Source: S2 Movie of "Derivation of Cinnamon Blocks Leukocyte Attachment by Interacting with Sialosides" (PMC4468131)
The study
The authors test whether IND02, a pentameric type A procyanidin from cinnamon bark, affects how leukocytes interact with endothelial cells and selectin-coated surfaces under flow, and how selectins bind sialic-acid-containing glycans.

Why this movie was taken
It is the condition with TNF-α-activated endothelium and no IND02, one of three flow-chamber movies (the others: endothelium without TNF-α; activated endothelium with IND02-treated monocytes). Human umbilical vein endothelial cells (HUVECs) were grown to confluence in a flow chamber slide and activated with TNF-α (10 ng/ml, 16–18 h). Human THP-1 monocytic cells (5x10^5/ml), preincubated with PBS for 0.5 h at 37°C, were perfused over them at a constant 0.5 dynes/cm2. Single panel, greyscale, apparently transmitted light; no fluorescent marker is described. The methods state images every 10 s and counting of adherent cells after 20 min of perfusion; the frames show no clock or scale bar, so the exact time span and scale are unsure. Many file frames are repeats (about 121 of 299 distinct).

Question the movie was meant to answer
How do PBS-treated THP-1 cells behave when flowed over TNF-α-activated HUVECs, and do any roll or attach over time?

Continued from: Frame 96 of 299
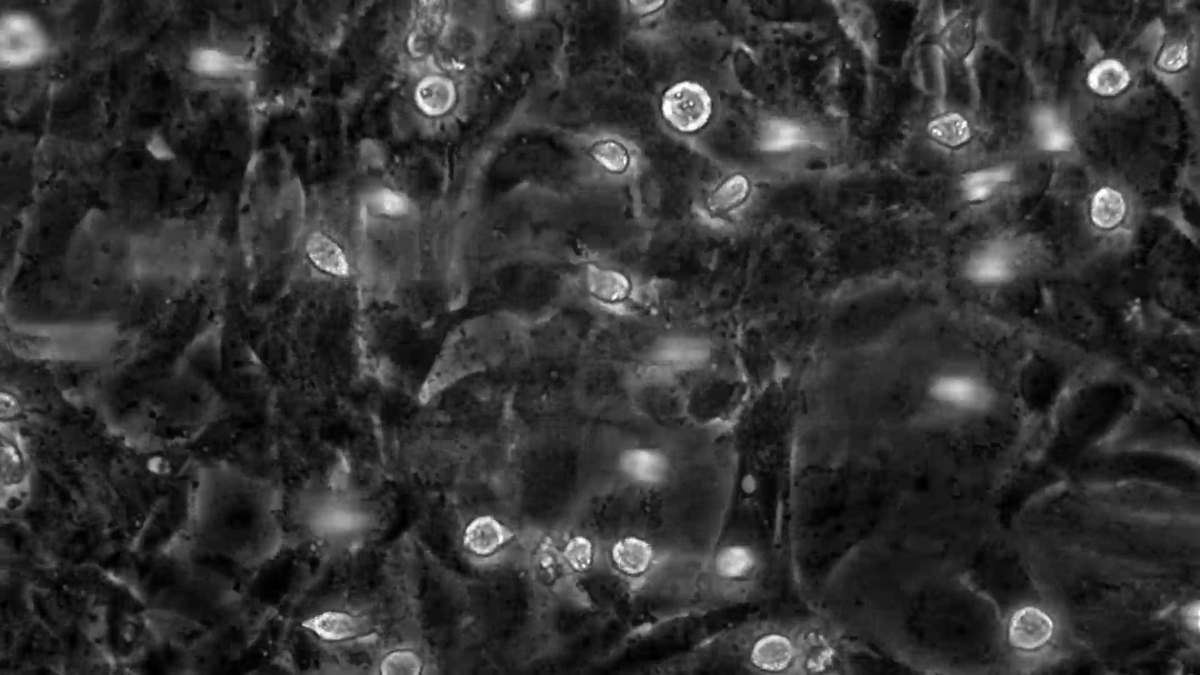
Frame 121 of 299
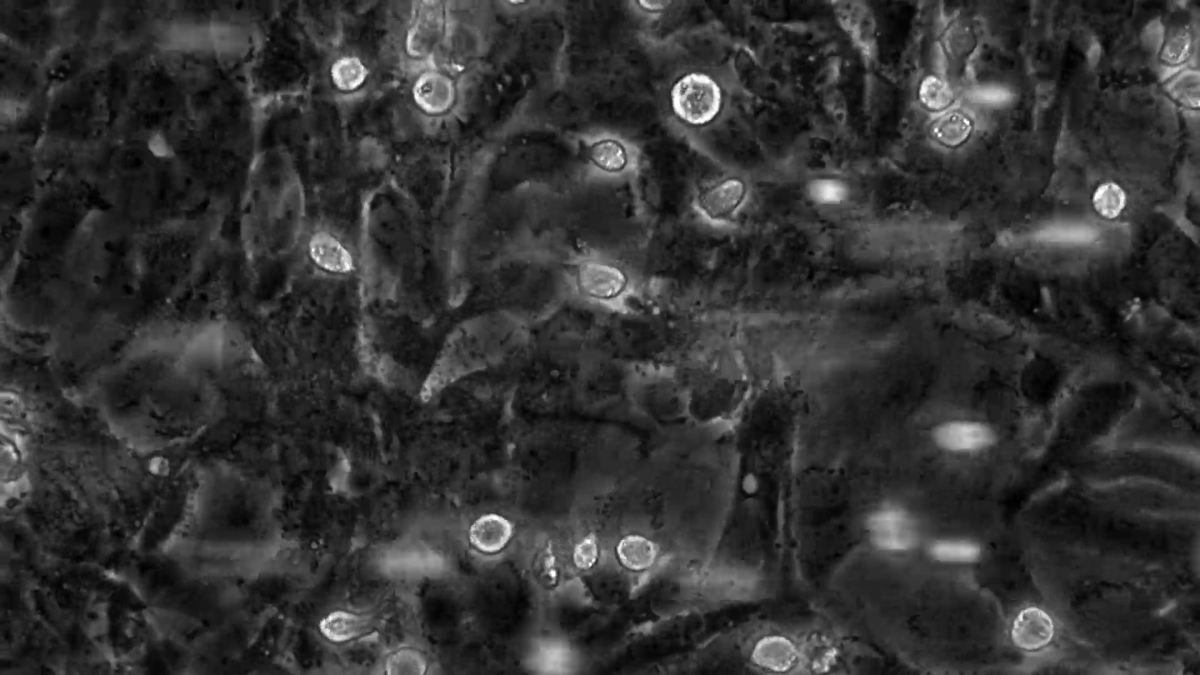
The activated endothelium captures two more THP-1 monocytes while those already bound keep remodelling. Both newcomers appear together after a lull in which almost no cells streamed past, so uneven delivery probably helps set the capture rate. One stops beside the upper cluster and stays put. The other arrives next to a held angular monocyte, shifts by less than its diameter into contact, then holds. That neighbour may have sheltered it from flow, or both may sit on an adhesive patch of endothelium; chance is also possible. Capture through L-selectin and PSGL-1 is unlikely, because THP-1 cells are reported to lack their own L-selectin (PMC6774396).

The round newcomer near the upper margin lost its site by the next image, when a similar cell appeared about two diameters away along the flow axis and stayed. It may have rolled or skipped before arresting, though detachment and a new arrival would look the same.

The two central monocytes have become broader and dimmer, as expected if they are flattening. Near the lower edge, one cell has retracted its point, while the spindle has become a teardrop, so adhesion still outlasts individual protrusions.

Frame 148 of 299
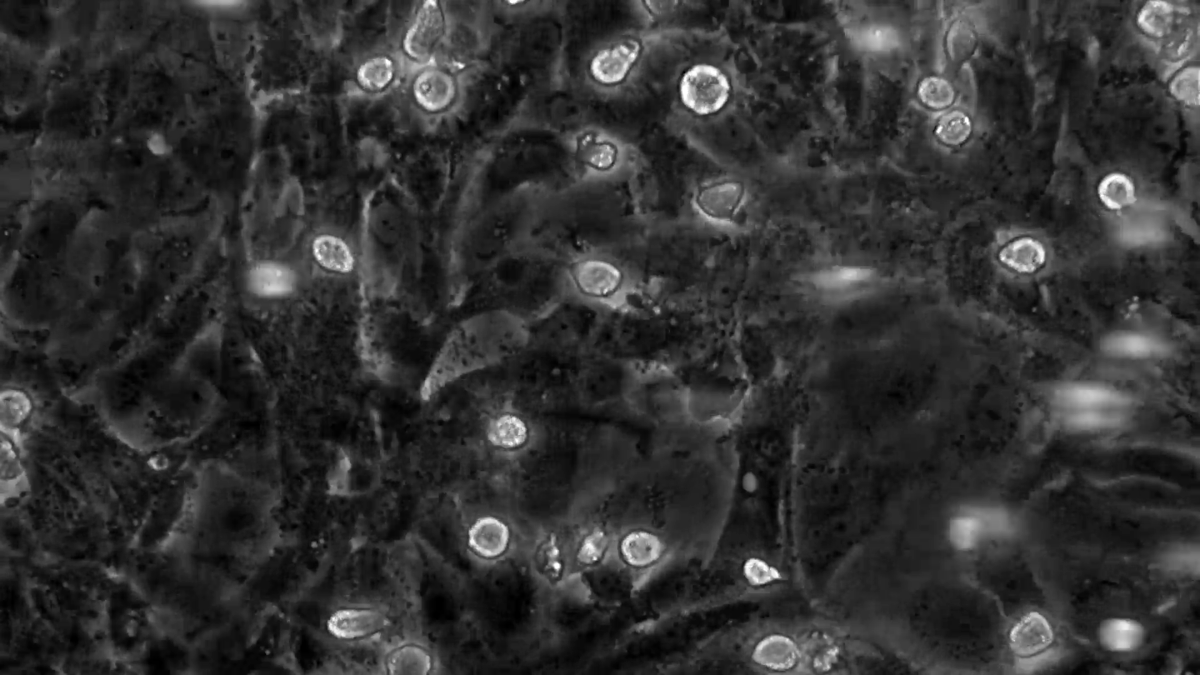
Activated endothelium is still recruiting monocytes, and one newcomer gives the best rolling candidate so far. A small THP-1 cell near the lower edge advances along the flow axis in every image after it appears, by at most about half its width each time and nearly one and a half widths in all, changing from angular to round to pointed. A one-way advance while outline turns over fits E-selectin bonds breaking behind and forming ahead, although its point leads rather than trails, so rapid crawling remains possible.

At least four other cells arrive abruptly and hold: a two-lobed one beside the large round cell, probably a pair or a constricted cell; a teardrop near the right-hand cell; a round one above the lower row; and a round one at the upper right margin. The teardrop keeps its site and tapered outline.

The monocyte that stopped beside the upper cluster now creeps steadily toward it, covering most of a diameter over the whole interval. That is much slower than the candidate, and probably integrin-based crawling. The upper central cell has become lobed without detaching.

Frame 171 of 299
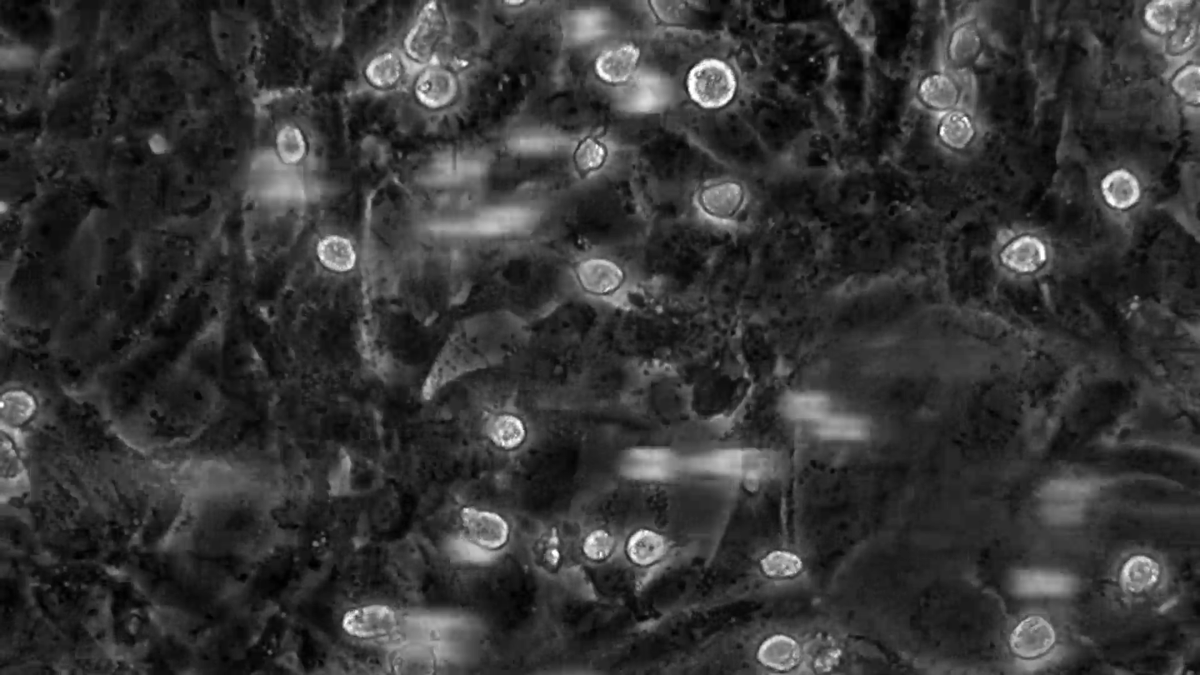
The endothelium keeps arresting new monocytes while those already bound crawl at their own rates. Two THP-1 cells appear together midway through the interval, one above the cell between the slender HUVECs and one near the right edge. By the next image both have moved the same way along the flow axis, the first by a little over its own diameter and the second by about half, and then both hold. One short step followed by arrest fits a brief roll or skip braked by firmer bonds, although sampling this coarse cannot separate the two.

The rolling candidate has slowed: it creeps by less than a body length in all, without skipping, and its pointed outline fills into an oval. It may have rolled and then been braked by integrins, but crawling explains the later movement more simply. The spindle near the lower edge advances the same way and broadens, while the upper central cell shifts slightly the other way and draws out a fine process. A monocyte in the lower row polarizes into a teardrop. Such varied movement under one shear favours control by each cell's actin and adhesions.

The two-lobed arrival has become a single tapered body, so it was probably one constricted cell rather than a pair. Many other cells still stream past, so capture remains selective.

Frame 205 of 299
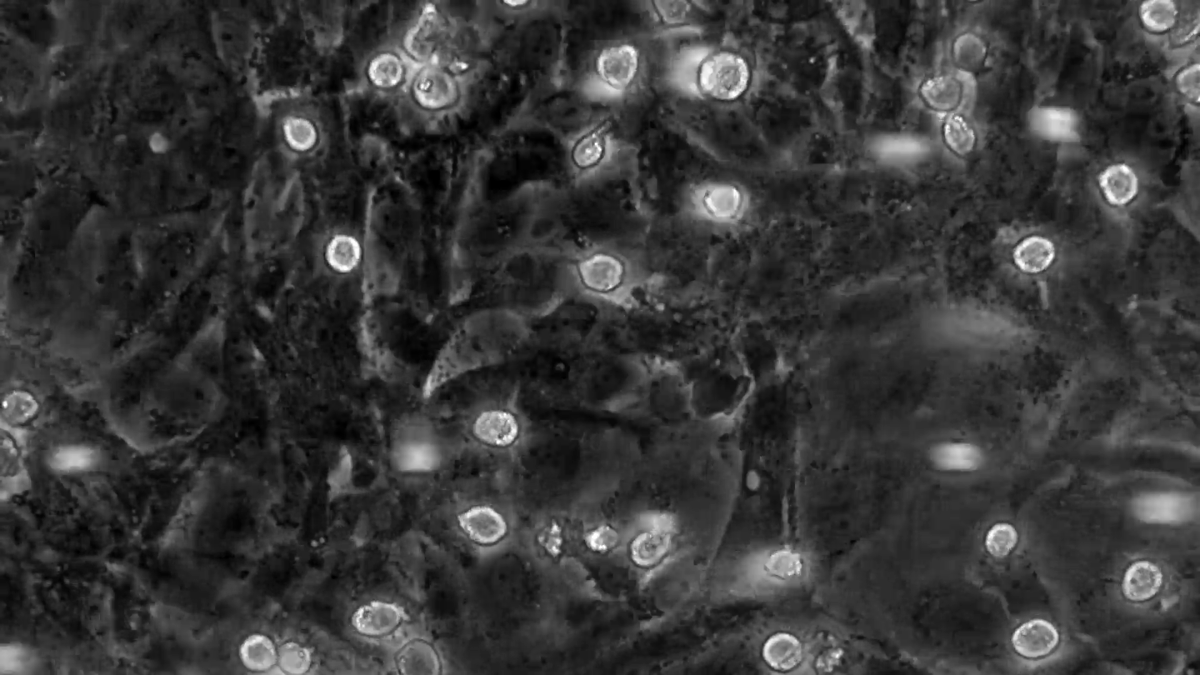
The activated endothelium is still capturing monocytes, and one held THP-1 cell now shows crawling most clearly. The cell below the crescent-shaped HUVEC first pushes out a dim, blunt lobe along the flow axis, then its body fills that side and it becomes a displaced oval. This front-first sequence fits actin-driven protrusion followed by contraction over integrin bonds, rather than passive rolling.

Two newcomers arrive at nearly the same time, one over the broadly spread HUVEC and one at the lower edge. Each is first seen short of its final site, moves about one and one and a half diameters respectively within one image, and then holds. A third later lands about two diameters from the lower-edge cell and, by the next image, has moved roughly one diameter into contact with it. All three moves run the same way along the flow axis, as a brief roll or skip under drag would, and the bound neighbour may have stopped the third by contact or by sheltering it. The crawling cell goes the other way, so it probably moves against the drag.

The cell between the slender HUVECs and the right-hand teardrop both round up without leaving, so retraction still does not mean release. Passing cells again become compact blurs, which may mean slower travel or weaker flow.

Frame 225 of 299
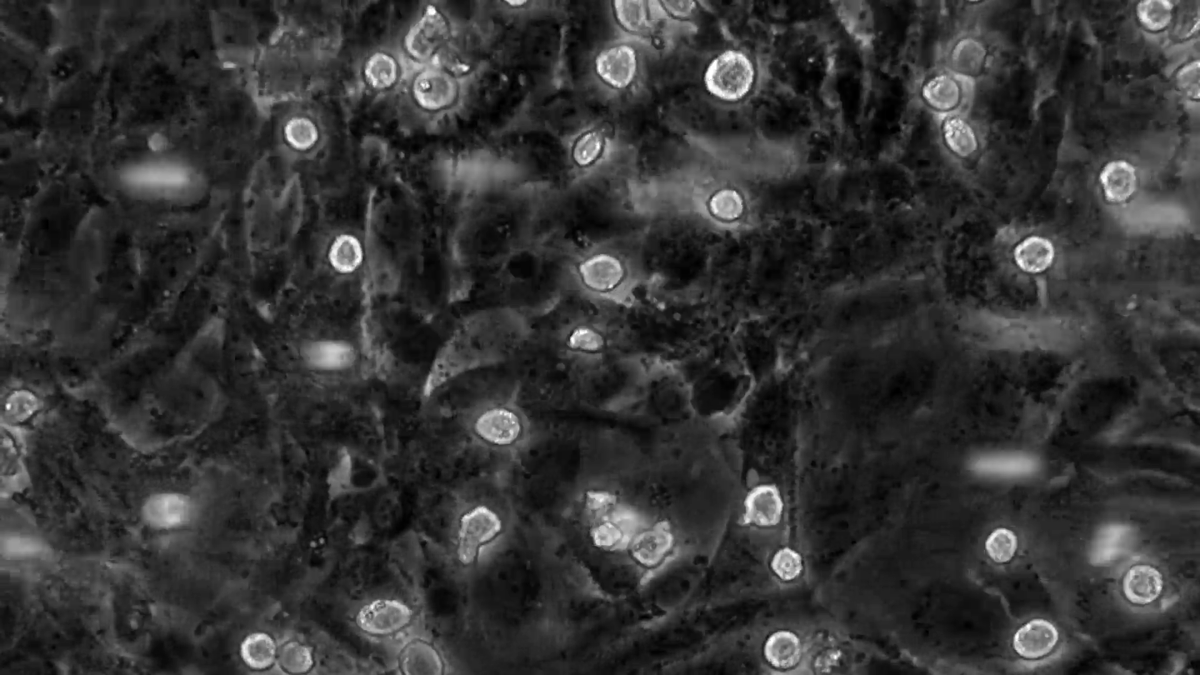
The activated endothelium is still holding nearly all its captured monocytes while one builds a clear new front. The THP-1 cell left of the small clump goes from a blunt-ended oval to an angular body, then pushes out a broad lobe over successive images. The lobe runs mostly across the flow axis, so drag is unlikely to have drawn it; actin-driven protrusion from an integrin-held body is more probable. The upper central cell, by contrast, has shortened its fine process without leaving.

The granular clump beside the lobed cell behaves differently. After holding still, it vanishes from its site within one image as a similar body appears against the next small body. It probably broke loose and lodged there, though a replacement would look the same. So sudden a shift, in a body that never polarized, fits a loosely held damaged cell or debris better than a motile monocyte.

Three crisp newcomers have just appeared: one irregular beside the broadly spread HUVEC, one small and central, and one at the upper edge. Whether they hold is unknown.

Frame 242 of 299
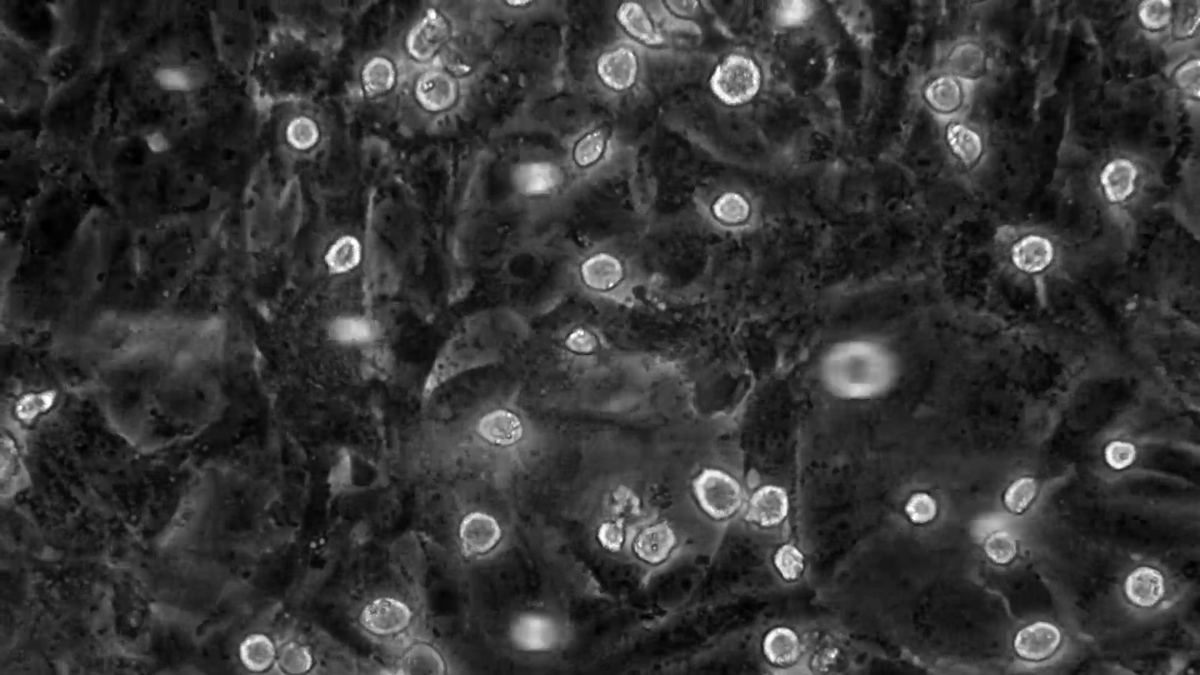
The activated endothelium gains at least four more THP-1 cells. A large one stops between the small clump and the irregular newcomer, then moves about half its diameter toward that newcomer and holds. Two more appear together over the right-hand HUVECs and keep their sites, one beside a fine strand of the sheet. A fourth, crisp and round, has only just appeared; the blurred body near its site one image earlier lies on the side toward which newly landed cells have been moving, so it was probably a different, passing cell. The three uncertain newcomers have all held, so their arrest was more than a brief tether.

The broad lobe on the cell left of the clump has been withdrawn, leaving a round body almost in place. That front was therefore a probe rather than the start of sustained migration, probably because its new adhesions did not mature. Meanwhile, the monocyte near the left edge stretches along the flow axis into a two-lobed form, and the cell between the slender HUVECs tapers again. Adhesion thus continues to outlast these cycles of extension and retraction.

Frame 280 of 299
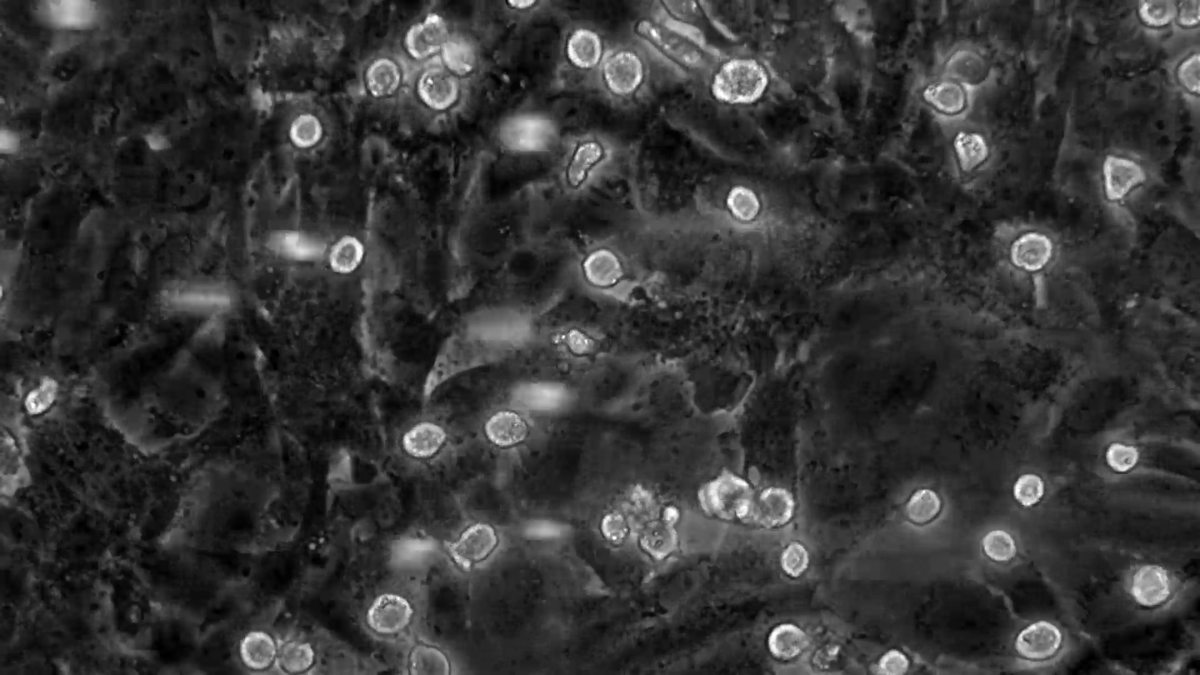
The activated endothelium keeps recruiting, but contacts now range from firm holds to short-lived ones. Three THP-1 cells arrive separately and hold: one near the crescent-shaped HUVEC, one beside the upper-edge monocytes and one at the lower edge. The first arrives with a thin tail along the flow axis, then creeps toward it as the tail shortens into the body. A shortening tether or a leading protrusion would explain this; rolling is unlikely at so slow a pace.

Several bodies gather between the small clump and the large neighbouring monocyte. One round body is gone by the next image, while others appear to shift by about a diameter onto the large monocyte, the same way that newly landed cells have moved, and still overlap it at the end. Bound cells therefore probably slow passing ones by contact or by disturbing the flow, too weakly to retain them all.

Held cells keep remodelling. The upper central monocyte extends a lobe across the flow axis, so drag did not draw it. Near the upper edge, another stretches obliquely until it reaches the large round cell and loses its bright rim, as expected of flattening; whether it is entering beneath the endothelium cannot be told.

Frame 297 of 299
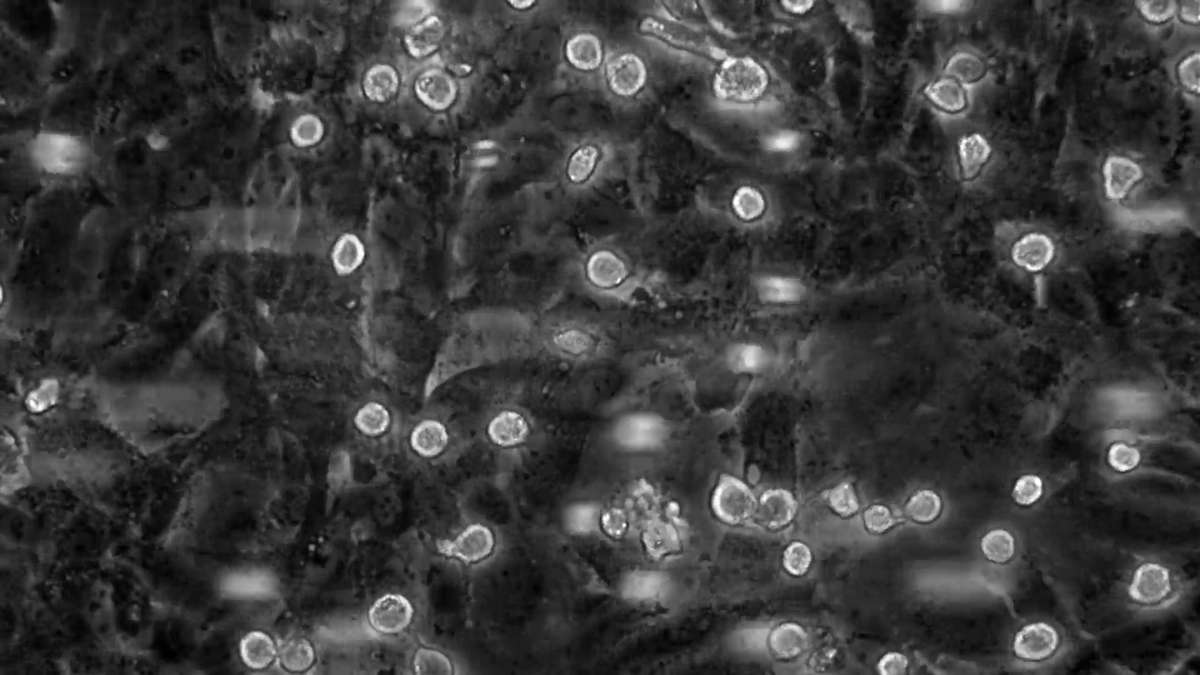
The activated endothelium is still adding monocytes, and bound cells appear to help slow others. Extra bodies on the large pair beside the granular clump come and go: they clear, one lodges between the pair, then it disappears just as two small THP-1 cells appear in the gap alongside. These may be cells released from the pair and recaptured within a few diameters, but fresh arrivals would look the same. They advance together by about half a body width, then one joins the next held monocyte through a thin process, while the other turns angular. That fits a brief rolling or crawling phase giving way to firmer adhesion. Another round cell lands abruptly near the crescent-shaped HUVEC and holds.

Older cells keep remodelling: the small one near the centre dims into a leaf shape, probably flattening, while the upper central one retracts into an oval. Across the movie, capture, durable adhesion and crawling are well supported, but sustained rolling is never resolved. Selectin dependence cannot be judged without the IND02 comparison.

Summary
TNF-α-activated endothelium turned passing monocytes into a lasting, motile adherent population. In other work, TNF-α induces E-selectin, VCAM-1 and ICAM-1; selectin bonds slow a monocyte and activated integrins then hold it. No molecule is visible here.

The HUVEC sheet began without a clear population of round THP-1 cells (frame 1). Streaming cells were evident by frame 7, and firm captures by frames 9–17. By rough count, about 8 crisp cells were attached at frame 17, about 19 at frame 96, about 34 at frame 205 and about 45 at frame 297, so arrests outpaced losses even though most passing cells were not caught. From about frame 52, held monocytes polarized, extended and retracted protrusions, crept short distances and sometimes flattened. The HUVECs largely kept their places, though some borders changed.

The frames show no clock. About 121 distinct images at 10 s would make roughly 20 min, but that calibration is assumed.

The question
The movie answers attachment clearly: PBS-treated THP-1 cells adhere progressively to activated HUVECs (frames 17, 96, 205, 297), and many keep their sites while others stream past. In the movie of HUVECs without TNF-α, a similar number of cells pass but almost none stays apart from a clump, so activation probably matters more than delivery. With IND02-treated monocytes, about 30 cells are attached at the end, against about 45 here, so adhesion is lower but far from abolished. Each condition is one field, and which bonds are affected is not visible.

Rolling is only partly answered. Most captures appear abrupt, but at least seven newcomers moved about half to two diameters within one image before holding (frames 24–27, 96–99, 161–163, 183–188, 198–200, 228–230), all the same way along the flow axis. That fits a last short roll or skip under drag. Slower advances (frames 138–148 and 290–292) are also candidates, but skipping, crawling or replacement by a new cell would look similar. Sustained rolling is not resolved, and blurred cells show transit only.

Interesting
1. Monocytes extend and retract protrusions without letting go (frames 64–242). Most that creep end up displaced the same way as the newcomers' hops, while the HUVECs stay put, but a few go the opposite way, probably against flow. In other work, LFA-1 on ICAM-1 lets leukocytes crawl upstream (PMC10651737). Confidence is high for the behaviour, moderate for the mechanism. Test: block VLA-4, LFA-1 or Mac-1 after arrest and track cells with known flow direction.

2. Attached monocytes often sit in pairs or groups, and some newcomers stop against bound cells (frames 121, 205, 280, 297). Local flow shelter, cell–cell contact or shared adhesive patches could explain this; L-selectin is unlikely, since THP-1 cells are reported to lack it (PMC6774396), and chance remains possible. Confidence is low to moderate. Test: compare spacing with random placement, and map E-selectin and VCAM-1 under the groups.

3. The upper and central parts of the very broadly spread HUVEC stay almost free of attached cells (frames 96–297), although cells pass over it. It may display less E-selectin or VCAM-1 per area. Confidence is low, from one cell. Test: stain both molecules after perfusion and map captures per HUVEC area.

